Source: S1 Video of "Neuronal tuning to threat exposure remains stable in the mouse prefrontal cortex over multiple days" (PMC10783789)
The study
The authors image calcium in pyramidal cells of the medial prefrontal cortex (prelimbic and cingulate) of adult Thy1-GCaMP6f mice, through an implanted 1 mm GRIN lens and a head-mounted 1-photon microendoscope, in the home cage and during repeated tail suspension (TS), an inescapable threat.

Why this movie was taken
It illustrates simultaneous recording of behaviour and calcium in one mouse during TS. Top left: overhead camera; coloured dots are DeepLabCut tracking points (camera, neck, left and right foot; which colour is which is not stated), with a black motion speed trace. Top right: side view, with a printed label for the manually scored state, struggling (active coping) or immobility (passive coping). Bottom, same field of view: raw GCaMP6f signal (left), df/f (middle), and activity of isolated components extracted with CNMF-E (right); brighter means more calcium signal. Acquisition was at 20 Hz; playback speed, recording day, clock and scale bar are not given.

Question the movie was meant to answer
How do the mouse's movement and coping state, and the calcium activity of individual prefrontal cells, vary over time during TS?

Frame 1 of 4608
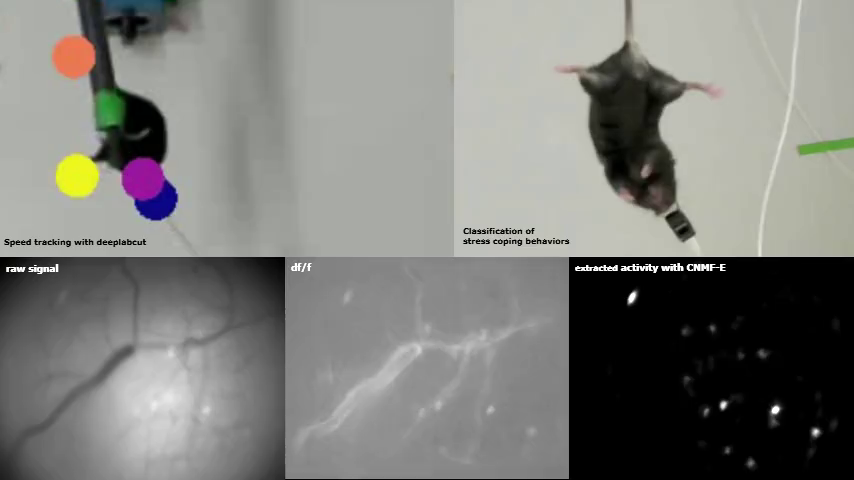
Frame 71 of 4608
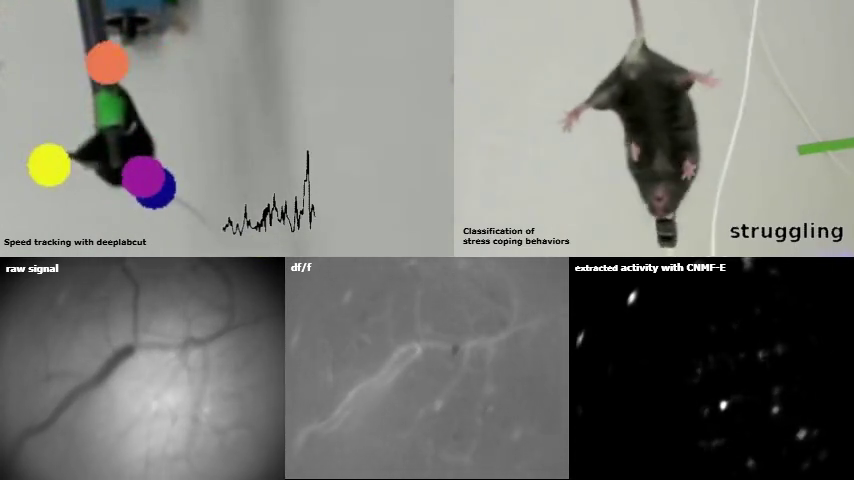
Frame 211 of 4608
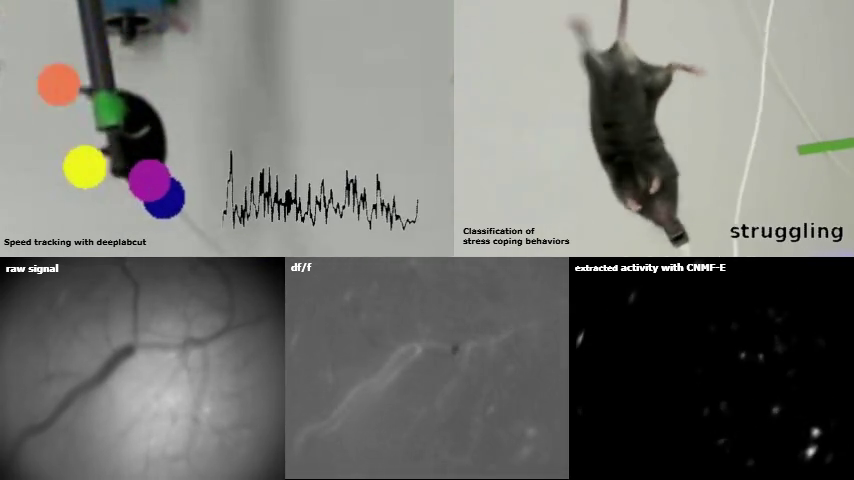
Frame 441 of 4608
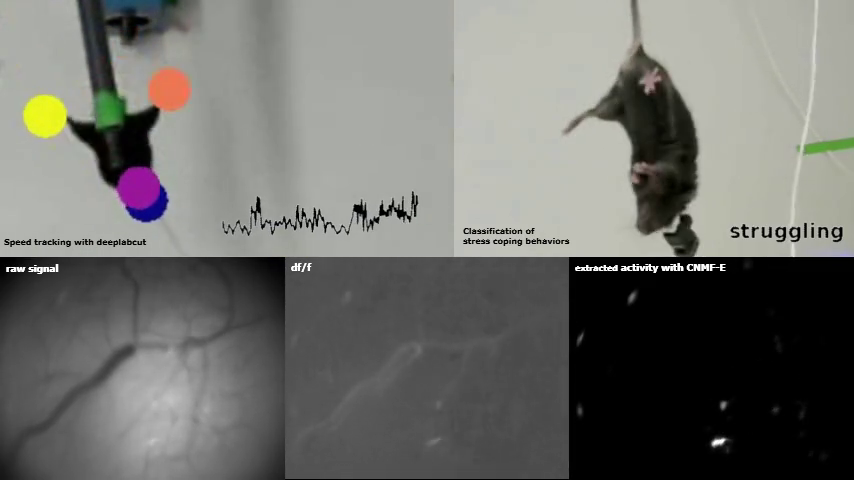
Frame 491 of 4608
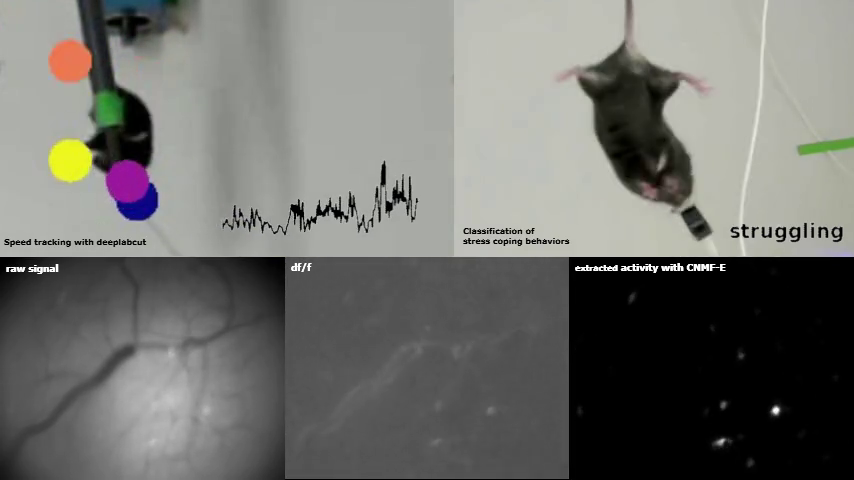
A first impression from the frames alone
A cell with the opposite sign to the vessel-branch spot: bright in struggling, below background in immobility. Seen: one position is a bright soma in df/f, with a matching CNMF-E component, in sampled struggling frames 71, 441, 491, 831, 1001, 1578, 1731, 2691 and 3549, and in unlabelled frame 1. The same place is a soft dark patch in immobility frames 920, 2235, 2498, 3023, 3418, 4206, 4338 and 4469. Frame 2103 is an exception: it is bright under an immobility label between efforts. The cell is not lit in every struggle. Inference: together with the vessel-branch spot it forms a push-pull pair, in which one cell loses activity during effort and the other during passivity. The notes describe only bright events here. CNMF-E traces are normally non-negative, so the extracted panel would hide the dark half of such coding and make immobility look emptier than it is.

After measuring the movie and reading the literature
A struggle-tuned cell whose dark patch is mostly silence
One prefrontal cell lights up mostly while the hanging mouse struggles, and its dark look during immobility is mostly its silent level drawn against the movie's own average, with a small extra dip whose cause is unknown.

The test that limits this report comes first. If the dark patch were nothing but silence, silent struggle and silent immobility should look alike. Matched in time, they nearly do: immobility is lower by 0.4 to 0.9 grey levels, with 9 of 9 bootstrap intervals above zero on df/f and 6 of 9 on raw. So a small state-dependent dip exists. My earlier statement that the floors were the same is withdrawn. Repetition could not be tested: neither other movie contains calcium images.

What is seen. One cell in one movie glows mainly when the hanging mouse struggles. Its signal follows the printed label at r=0.55 and speed at 0.50 after detrending, more strongly in the second half, and no circular shift matched these. The dark patch lies on the soma and image shifts are under a quarter of a pixel. Nine of ten listed bright frames and all eight listed dark frames were reproduced at the nearest decoded frame. The tuning is graded: the cell is active in 76% of struggle and 25% of immobility samples, and in 14 of 17 struggle bouts.

Most of the darkness comes from the display. The df/f panel is close to raw divided by its movie-long mean (R2 0.95) and averages to a flat grey. On such a display a sometimes-bright cell must look dark when silent, and 60 of 61 components lie below their own mean when silent. Silent struggle samples are almost as dark: 74% fall below -5, against 82% in immobility. The remaining dip is about 6-13% of the immobility depth.

The dip is not unique. Of 15 struggle-tuned components, 10 are lower in immobility when silent, and across 61 components the difference follows tuning (r=0.69). Decay, weak activity that extraction drops, neuropil, crosstalk or true suppression could each produce it; none was tested.

There is no evidence for a special pair. Soma and vessel spot oppose each other at -0.35, but within each label the correlation is weak (-0.11, +0.03), and after removing label and speed it is slightly positive. Twenty-six of 2,080 pairs are more opposed. Shared behavioural state is enough.

The extracted trace of this soma follows df/f at 0.95, so it hides little here; the vessel spot is less well represented (0.23), though its nearest strong component may be another source and a vascular or focus part is not excluded.

The paper already reports and plots struggle- and immobility-selective cells, and the warning about non-negative extraction is in print. What is left as new is a small, unexplained shift of the silent level.

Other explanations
(a) Suppression below rest as the main cause of the dark patch, about 5%. For: the matched dip above; a lower uncorrected floor in frames 2700-3700 (-6.9 against -5.7); lower values at 6 and 8 samples after an event (-0.34, -1.07; n=15, 10), back at -0.09 by 10 or more. Against: the dip is under one grey level, and silent struggle samples are nearly as dark.
(b) Weak state-dependent signal below the CNMF-E threshold, as a minor addition, about 50%. For: of 15 struggle-tuned components (df/f r>0.2), 10 have a silent floor lower in immobility with intervals above zero, up to 1.8 grey levels; across 61 components 16 are lower in immobility and 12 lower in struggle, and the difference follows speed tuning (r=0.69). Against: neighbouring-cell crosstalk or neuropil could give the same.
(c) A specific push-pull pair with the vessel spot, about 5%. For: r=-0.35. Against: within-label r is -0.11 and +0.03; after removing label and speed it is +0.14 (p=0.05, wrong sign); the pair ranks 27th most negative of 2,080 and other struggle cells oppose the spot more, to -0.54.
(d) Motion, bleaching or blood flow as the cause of the soma signal, about 3%. Against: tiny shifts, compact patch, survives ring subtraction and detrending. Against my dismissal: signed sub-pixel shifts do correlate with the soma (0.34, -0.51) and more with the vessel spot (-0.45, 0.64). Shifts may themselves follow struggling or cell brightness; a vascular or focus part is not excluded for the vessel spot.
(e) The non-negative CNMF-E panel hides information. Small for this soma, larger for the vessel spot: r=0.23 with its nominal component, which has no speed tuning (r=-0.02); the nearest strong component is about 7 px away and may be another source.

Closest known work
PMC10783789 (opened; source): reports struggle- and immobility-selective prefrontal cells in the same preparation and probably the same session. The tuning is therefore not new; left over is only the account of the dark floor and its small dip.
PMC7815594 (opened at passages; Calcium Imaging and the Curse of Negativity): already argues that non-negativity assumptions, including in CaImAn, can miss inhibited neurons. Same warning; differs in organism (zebrafish and simulations) and in that no negative response is established here.
PMC5871355 (opened at passages; CNMF-E): non-negative temporal components with a constant baseline modelled separately, confirming the reader's premise.
PMC13194518 (opened at passages; iMOSS): medial septum photometry in tail suspension; no single cells.
PMC11447212 (not opened, abstract opening only): hippocampus-mPFC circuit activity in coping.

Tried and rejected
Median, 5th-percentile and minimum baselines fit the df/f panel less well (median close, 0.94). Dark patch off the soma: rejected. Drift: tuning survives detrending and the second-half test. My own earlier claim that the silent floors are the same in both states: withdrawn; it rested on a floor-corrected comparison (+0.29 and +0.05, SD 1.30), and the time-matched test finds a small difference. Floor-versus-mean correlation of 0.995: downgraded as nearly built in. Identity with Fig 3a cell #95: not established; figure files were not readable by script. Not run: source data analysis, other sessions, two-photon imaging.

